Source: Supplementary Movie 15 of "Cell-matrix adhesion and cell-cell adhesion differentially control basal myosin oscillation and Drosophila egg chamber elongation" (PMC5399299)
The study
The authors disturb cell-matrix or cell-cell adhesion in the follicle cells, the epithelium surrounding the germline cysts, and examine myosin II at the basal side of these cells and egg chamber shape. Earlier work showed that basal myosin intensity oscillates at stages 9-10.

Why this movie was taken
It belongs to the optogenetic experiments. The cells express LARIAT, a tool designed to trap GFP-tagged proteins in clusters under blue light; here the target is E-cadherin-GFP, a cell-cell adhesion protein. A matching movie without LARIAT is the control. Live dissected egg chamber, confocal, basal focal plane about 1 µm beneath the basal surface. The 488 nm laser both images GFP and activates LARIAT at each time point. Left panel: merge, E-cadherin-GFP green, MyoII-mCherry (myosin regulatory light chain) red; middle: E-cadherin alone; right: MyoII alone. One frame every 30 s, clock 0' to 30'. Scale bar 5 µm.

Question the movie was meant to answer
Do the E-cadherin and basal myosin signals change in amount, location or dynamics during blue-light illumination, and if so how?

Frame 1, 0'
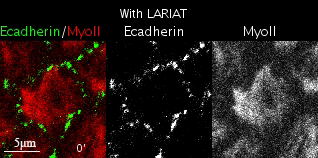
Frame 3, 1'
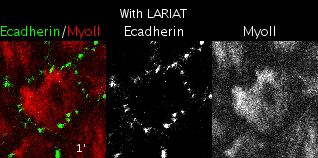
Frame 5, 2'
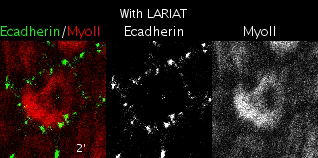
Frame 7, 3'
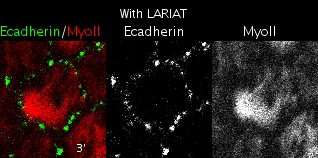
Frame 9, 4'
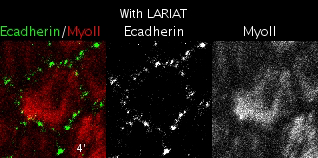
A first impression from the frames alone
A persistent myosin-poor zone survives successive pulses, and the silent territory around it grows. Seen: MyoII surrounds a small round hole in the central cell from 0' to 3'. The second pulse surrounds a slit at about the same place (7.5' to 11'), and at 17.5' to 19.5' strands frame a larger oval. From about 21' to the end, most of the right and centre of the base lacks dense MyoII, and pulses stay at the left and upper margin. The lower-left neighbour also builds arches around an empty centre at 8' and again at 15.5' to 16.5'. Inference: pulses may be assembled around a stable cortical domain that resists myosin recruitment, such as a region without matrix anchors, a ROCK-poor or phosphatase-rich patch, or an organelle close to the membrane. Its growth as cadherin falls could mean that pulses are losing the ability to invade the cortex. The notes mention the empty centre at single times but do not treat it as one lasting structure.

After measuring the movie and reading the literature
A lasting myosin-free spot at a cell's base
In one fruit-fly egg-chamber cell, repeated pulses of the motor protein myosin leave the same small spot empty for about 20 minutes, but whether this spot truly grows as cell-cell adhesion is lost cannot be separated from a sudden imaging change.

First, what is missing. This is one cell (1 of 1 fully in view), with no z-stack and no nuclear, actin, ROCK or matrix-adhesion marker. The cause of the hole is untested, and its growth is only partly supported.

What is seen: basal myosin in this cell comes in pulses, and one spot stays empty. I chose the darkest interior place from the first 4 minutes only and followed it. In coordinates moving with the cell outline its median intensity rank for the rest of the movie is 3%, below all 72 comparison sites; without that correction it is 4%, and at least one of 57 sites is as dark. The spot lies near the cell middle, is as dark as the gaps between cells, and is dark between pulses as well. The pulse pattern as a whole repeats only weakly (correlation 0.21-0.55).

The growth is less secure. The gap is 1.1-1.7 um wide up to 15.5 minutes, 1.5-2.25 um just before 17.5 minutes, 2.1-3.2 um just after, and back to 1.5-2.0 um at the end. At 17.5 minutes E-cadherin drops by more than half and myosin rises across the field in a single step, probably a change of focus or acquisition. The right-hand strand had already moved away before it, so something may have widened, but it is not a steady expansion. Late on, the middle is a weakly bounded dim region.

Comparison: the matched no-LARIAT cell has no such hole (1 of 1; contrast 1.09 against 2.43). But the hole is there at time zero, before most E-cadherin has gone. One wild-type cell in another movie keeps a narrow slit for 14 minutes, with ROCK sometimes bright in it. One E-cadherin RNAi cell has a large empty centre throughout.

The paper reports that E-cadherin loss moves myosin and F-actin from the middle to near the junction, and plots it over 21 cells. It prints this very cell with the hole visible but does not, in the passages I read, treat the hole as one lasting place. The two plain explanations are a section through the nucleus or domed cytoplasm just above the base and a fixed gap between stress fibres. Each has evidence against it: the control at the same nominal depth lacks the hole, and the first pulse closes a ring around it. A cortical patch that refuses myosin is possible but the least supported. I confirm persistence in this cell, leave the mechanism open, and rate interest low.

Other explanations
1. Fixed gap between stress-fibre bundles, refilled around because myosin reloads on the same fibres (about 35%). For: a wild-type cell keeps such a slit for 14 min (MyoII 0-28, flanks 19-209), drifting about 7 px; the hole is elongated along the fibres. Against: here a ring closes around it in the first pulse; 1 wild-type cell only.
2. Stable cortical patch poor in ROCK, rich in phosphatase or lacking anchors (about 12%). For: E-cadherin RNAi cells lose medial ROCK and integrin (Fig. 4d,f). Against: in the wild-type slit ROCK reaches 102-129 at 12'-13', like its flanks; other genotype, so indirect. Untested in this cell.
3. E-cadherin already partly lost before 0' and the hole opened by it (about 8%, can combine). For: absent in the control. Against: myosin is still mostly medial at the start.
4. Noise or drift as source of the persistence: rejected by the train/test ranking.
5. Growth wholly from refocusing at 17.5': not excluded for the width jump; the right-flank shift in frames 31-35 happened before it, but is at low signal.

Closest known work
Nearest: PMC5399299 (source, opened by keyword and figures): same medial loss and junctional gain after E-cadherin loss; it does not analyse one site kept empty from pulse to pulse. PMC5865161 (opened, keyword passages): basal oscillator with ROCK flow from junction to medial cortex and little lateral myosin diffusion; no lasting hole in the passages read. PMC7263567 (opened, keyword passages): integrin loss shifts F-actin towards the cell edge; different perturbation. PMC11001887 and PMC4759631 (opened, but my search words for holes, nucleus or devoid regions had no match). PMC7877910 (abstract only): cortical stress fibres form preferentially beneath the nucleus, a lead that runs against simple nuclear exclusion. Left as new: only that the same spot is spared from pulse to pulse in this one cell.

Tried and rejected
Thresholded void area leaks into the rim. My first width series used 5-frame averages that mixed frames from both sides of the 17.5' step; repeated with separate windows, which weakened the growth claim. Whole-crop search for enclosed minima landed on a junction in the control; replaced by an outline-restricted search. Control split-half test picked a site at the outline margin, uninformative. Map correlation between pulses is 0.21-0.55 for separate pulses: overall patterns do not repeat strongly. The 0.87 value is for adjacent late windows.

